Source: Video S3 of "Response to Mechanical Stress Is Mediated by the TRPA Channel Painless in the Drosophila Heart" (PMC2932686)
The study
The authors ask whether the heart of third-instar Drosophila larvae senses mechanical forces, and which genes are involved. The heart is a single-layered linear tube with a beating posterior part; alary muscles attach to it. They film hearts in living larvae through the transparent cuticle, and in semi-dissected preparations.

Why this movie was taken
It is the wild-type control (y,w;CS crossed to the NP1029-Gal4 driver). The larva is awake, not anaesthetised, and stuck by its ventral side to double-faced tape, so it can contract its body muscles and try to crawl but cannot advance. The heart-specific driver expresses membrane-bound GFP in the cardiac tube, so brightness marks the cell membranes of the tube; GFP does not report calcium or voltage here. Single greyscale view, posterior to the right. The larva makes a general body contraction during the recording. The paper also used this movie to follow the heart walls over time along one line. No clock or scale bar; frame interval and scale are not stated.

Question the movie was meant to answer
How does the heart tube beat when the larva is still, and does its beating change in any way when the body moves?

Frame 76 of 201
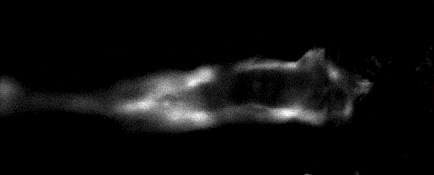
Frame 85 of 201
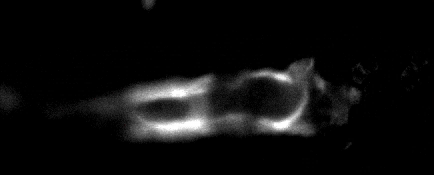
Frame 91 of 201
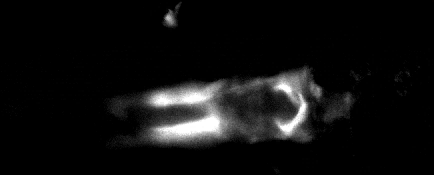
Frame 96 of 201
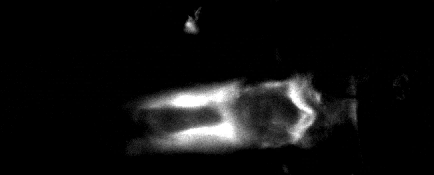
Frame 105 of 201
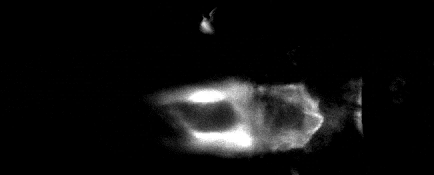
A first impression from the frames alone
Hysteresis: beating resumes while the heart is shorter than when beating stopped. Seen: around the last contraction before the pause (frames 69-76) the distance from the chamber's front shoulder to its tip is clearly longer than the same distance at restart (138-144). This holds even if the tissue behind the chevron is counted as heart. Beating therefore stops during loading at mild shortening and restarts during unloading at stronger shortening. Inference: a fixed length threshold does not fit. Sensitivity to rate or direction of deformation, adaptation of a mechanosensor, or a timed decay of inhibition fit better. Tilt and uncertain landmarks limit the length comparison.

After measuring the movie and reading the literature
Larval heart restarts while its rear stays squeezed
In crawling fly larvae the heart stops early in a body contraction and, in all three complete pauses measured, restarts while its rear part is shorter than when it stopped, although the whole heart was clearly shorter in only two of the three.

The decisive tests, true 3D length and a ramp-and-hold of single segments, cannot be run on these movies, and one of the two usable repeats goes against a whole-heart loop.

A fly larva's heart stops briefly when the body contracts. The first reader noticed that, in the control movie, the heart looks longer at its last beat than at its restart, and argued for hysteresis.

The timing is solid. Beats come every seven frames, slow to eleven, stop after frame 73 and resume at frame 139. The length difference is present, but its size depends on what is matched. Tracking tissue through the motionless pause gives 0.96 of starting length at the first missed beat, 0.56 at the shortest and 0.72 at restart. The outermost edge gives about 20% shortening, and one plausible match of the rear arc to the later chevron gives almost none.

Two other movies have a complete pause and usable body-wall marks. In the rescued mutant (S6) the heart region is again shorter at restart, 0.78 against 0.87 at the missed beat. In the other wild-type movie (S1) it is not, 0.89 against 0.86. Resampling the landmarks leaves these signs unchanged. Whole-heart hysteresis is thus seen in two of three pauses.

What holds in three of three is regional: the rear is shorter at restart than when beating failed, by 0.31 in S3, 0.44 in S6 and 0.16 in S1. A compressed rear is not enough to hold an arrest, within the limits of 2D imaging and rear tilt. The middle had regained its resting length at restart in S1 and S6, but not in S3, where it was about 0.85. I therefore do not claim the middle segment as trigger. A mild local threshold with a delay of about two beats also fits S1 and S6. Cause and mechanism are untested: elapsed time, direction of strain and wave position change together.

The paper plots this pause at one line (Fig 1B) and its rescues in the same way (Fig 2C). It says pauses coincide with a muscular wave. It also reports that dissected hearts stay stopped for 26 s after a 1-s press and resume beating under maintained pressure. The reader's inference, that no fixed deformation threshold governs beating, is thus already implied there, on a slower timescale. I found no comparison of stop and restart lengths in the passages read, nor in the two other papers opened.

Verdict: observation partly confirmed; interpretation plausible but not specific.

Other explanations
1. Timed decay or sensor adaptation. For: pauses last about 35 (S1), 36 (S6) and 66 (S3) frames, roughly 2.5-3.3 s if a resting beat takes 0.35 s (170 bpm, Fig 1). In dissected hearts a 1-s press gives a 25.8-s pause, and beating resumes after 30 s of maintained pressure. Against: that timescale is about ten times longer. Probability 0.35.
2. Sensitivity to direction or rate. For: in 3 of 3 pauses beating stops while the whole heart shortens and restarts while it lengthens, 19-25 frames after the minimum. Against: direction and elapsed time are confounded, and in S6 the rear had not yet begun to lengthen at restart. Probability 0.2.
3. Projection or landmark artefact. For: rear structures change appearance and depth in S3, and one landmark match removes the gap. Against: body-wall marks in S6 show the same sign. Probability it explains most of the S3 whole-length gap: 0.3.
4. Discrete beats: the true stop lies between last and missed beat. Tested; the gap survives in S3 and S6, and the sign reverses in S1.
5. A mild local threshold plus delay. In S1 and S6 the middle passes its missed-beat length at about frames 266 and 76, 10 and 8 frames (about 2 beats) before restart. Not excluded, so no true loop is required there.
6. Pressure, load or extracardiac input rather than length: not testable here.

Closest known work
Nearest, opened: PMC2932686 (the source). Same arrests, coincident with a body-wall wave, plus adaptation under sustained pressure in dissected hearts. Left as new: regional length at stop versus restart in three intact larvae.
PMC9515499 (passages opened): Piezo in fly hearts; hypotonic diastolic arrest mainly when Piezo is lost, reversible; adult hearts, not crawling larvae.
PMC10822924 (passages opened): alary muscles deform in crawling larvae and organs move asynchronously with the body wall; no heartbeat timing in those passages.
PMC8382116 (not opened, listing only): mammalian pacemaker mechanosensitivity on fast and slow timescales.

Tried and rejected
Middle-segment re-extension as a general trigger: fits S1 and S6, fails in S3. Whole-heart length as a common threshold: S1 and S6 disagree. Automatic beat detection from mean brightness missed or added beats in S3, S1, S6 and S4, so beat frames came from kymographs and stills, and the missed-beat frames are estimates. A simple axial-edge length in S3 was rejected because the edge changes identity as rear tissue comes into focus. S7: landmarks leave the field during the contraction, so no length. S4 slows without a clear arrest, not pursued; S5 not measured. A speed threshold was not fitted: too few episodes.

